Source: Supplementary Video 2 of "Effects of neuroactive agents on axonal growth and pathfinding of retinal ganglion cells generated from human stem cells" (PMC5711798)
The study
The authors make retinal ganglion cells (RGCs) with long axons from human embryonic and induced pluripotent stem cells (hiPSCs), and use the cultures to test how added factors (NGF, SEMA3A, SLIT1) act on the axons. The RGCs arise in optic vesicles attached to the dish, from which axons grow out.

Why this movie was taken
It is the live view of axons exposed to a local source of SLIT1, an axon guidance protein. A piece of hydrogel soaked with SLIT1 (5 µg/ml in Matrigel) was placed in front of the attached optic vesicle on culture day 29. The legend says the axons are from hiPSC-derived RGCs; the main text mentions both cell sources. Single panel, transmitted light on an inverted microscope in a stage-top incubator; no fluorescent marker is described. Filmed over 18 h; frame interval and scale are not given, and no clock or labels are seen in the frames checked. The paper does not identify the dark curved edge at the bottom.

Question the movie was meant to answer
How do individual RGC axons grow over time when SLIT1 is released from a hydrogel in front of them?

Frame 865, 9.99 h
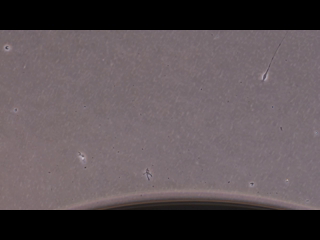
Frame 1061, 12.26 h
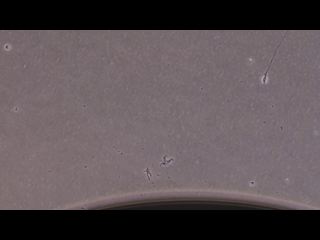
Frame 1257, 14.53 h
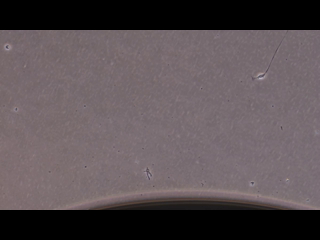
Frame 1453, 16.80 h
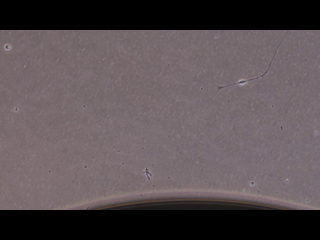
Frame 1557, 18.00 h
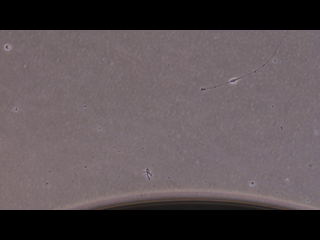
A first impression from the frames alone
A spindle-shaped body follows the leading tip in steps, resembling a cell body trailing a leading process. Seen: the tip advances fairly steadily while the body falls behind, nearly halts at about 17.0-17.4 h, then jumps forward before the shaft corner releases. Known: many migrating neurons extend a leading process first and move the cell body in saltatory steps. Inference: this structure may be a migrating cell dragging a process, not an axon tip, and the leader's rounded body could be the same. A varicosity or growth-cone-like wave running along an axon is the main alternative. The choice changes what SLIT1 is acting on: guidance or migration.

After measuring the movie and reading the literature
Bright body rides forward with the growing fibre
In one filmed human retinal nerve fibre, a bright swelling behind the tip drifts forward with the stretching fibre and slips back once, without the repeated catch-up steps of a walking nerve cell; whether it is a cell body or an old tip cannot be settled without a nuclear stain.

The tests that would identify this body, a nuclear stain and a shaft traced to a soma, cannot be run on this film. What can be tested is how it moves, in one body on one axon.

After this human retinal axon turns away from the SLIT1 gel, a bright spindle stays behind its tip. The widening gap is real: the tip runs at 16.7 px/h, the spindle at 9.1, and the gap grows from 9 to 33 px. Step-like motion is not. There is one halt with reversal, at 17.04-17.39 h, when the body slips back 1.3 px against tracking noise of 0.03-0.05 px. The tip stalls at about the same time. The body resumes its old pace, without a jump, half an hour before the shaft corner releases.

A soma moving in steps should close on marks ahead of it. In 0 of 2 testable windows does this happen. From 17.2 h the one tracked front mark holds 19-20 px, after recoiling with the body. In 16.0-16.9 h the front segment instead moves away from the body, at about 70% of the way from body to tip speed. That second result goes against rigid co-movement, and also fits a soma lagging before a catch-up the film never reaches. Behind the body, one mark keeps 26-28 px and a farther one falls from 32 to 39 px behind. The leader's shaft stretches likewise while growing. So the distal fibre moves forward and stretches, with the body in it.

The history leans toward a former tip. The follower arrives as a dark spear, stalls for hours and gains a threefold halo while a static speck barely changes. A new process then emerges from its end, withdraws, and returns to the left. I infer a stalled, rounded tip that produced a new growth cone, at about 60%. A cell remains at about 30%: the dark core kept its area, the leader's body was bright from the start, and a published model gives migration and axon growth the same flow.

The paper reports the turn and retraction but, in what I read, not the body. Its SLIT1 figures show bent axons and collapsed growth cones without such a bulb; unidentified bright spots occur in controls too. Forward bulk movement is established in chick and Aplysia axons. What is left is one human example, without a control movie, so nothing can be said about SLIT1's part.

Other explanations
1. Neuron or precursor with a soma, a leading process and a very long rear process: about 30%. For: spindle with bright halo, lengthening front process, front segment outrunning the body in 16.0-16.9 h, leader body bright and granular from the first frame at about 25 px/h. Against: 1 recoil and no catch-up step in about 3.5 h; follower not phase-bright at first; rear process long, where a review gives migrating neurons a short one. The paper's labelled cell bodies lie in the vesicle, BRN3B and SNCG mostly at its margin (Fig. 1).
2. Growth-cone-like (actin) wave along a stationary shaft: about 4%. Against: marks on both sides move forward too; the tracked marks are not overtaken.
3. Non-neuronal cell or debris stuck to the axon: about 5%. Against: coaxial with the shaft, bends with it, the process emerges from it.
4. Tracking, drift or splice artefact: under 1%.

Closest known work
PMC5544698 (opened, passages), the nearest: in chick sensory and Aplysia neurons, microtubules, docked mitochondria and phase-dense material move forward in bulk during elongation. Same: shaft marks advance. Differs: there bulk motion matches tip speed on average; here the body moves at about half tip speed.
PMC11524947 (opened, passages): forward flow declines with distance from the growth cone, as here; migration and axon growth share one flow model.
PMC7490296 (opened, passages): migrating neurons alternate leading-process extension and soma translocation. Differs: no such cycle seen.
PMC4322369 (opened, passages): parent method; no growth-cone time-lapse in what was returned.
Not opened (abstract openings only): PMC3823856, PMC5741660 and PMC4805541.
Left as new: one example, in a human stem-cell RGC culture, of a bright bulb trailing a re-grown, turned tip. No paper found showing it, but the searches were limited.

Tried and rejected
My first report said the body hardly moves relative to the fibre; a check contradicts this for 16.0-16.9 h, and the claim is narrowed to 'carried forward in a stretching shaft'. Body trackers in checks were caught by or near the letterbox edge; redone in a check, and a check tracker numbers discarded. A fixed body/tip ratio (0.46-0.51) was rejected as proof of uniform stretch: it depends on the zero point. The near rear mark was mistracked onto the corner; redone in a check, usable from about 16.5 h (spacing 7.1-8.7 px; its earlier 4.3-7.8 px rise is a tracker artefact or real lag, undecided). Tip values before about 14.5 h in a check are invalid. Debris halo control missed its target; redone in a check. Size as a test of soma rejected: no scale.

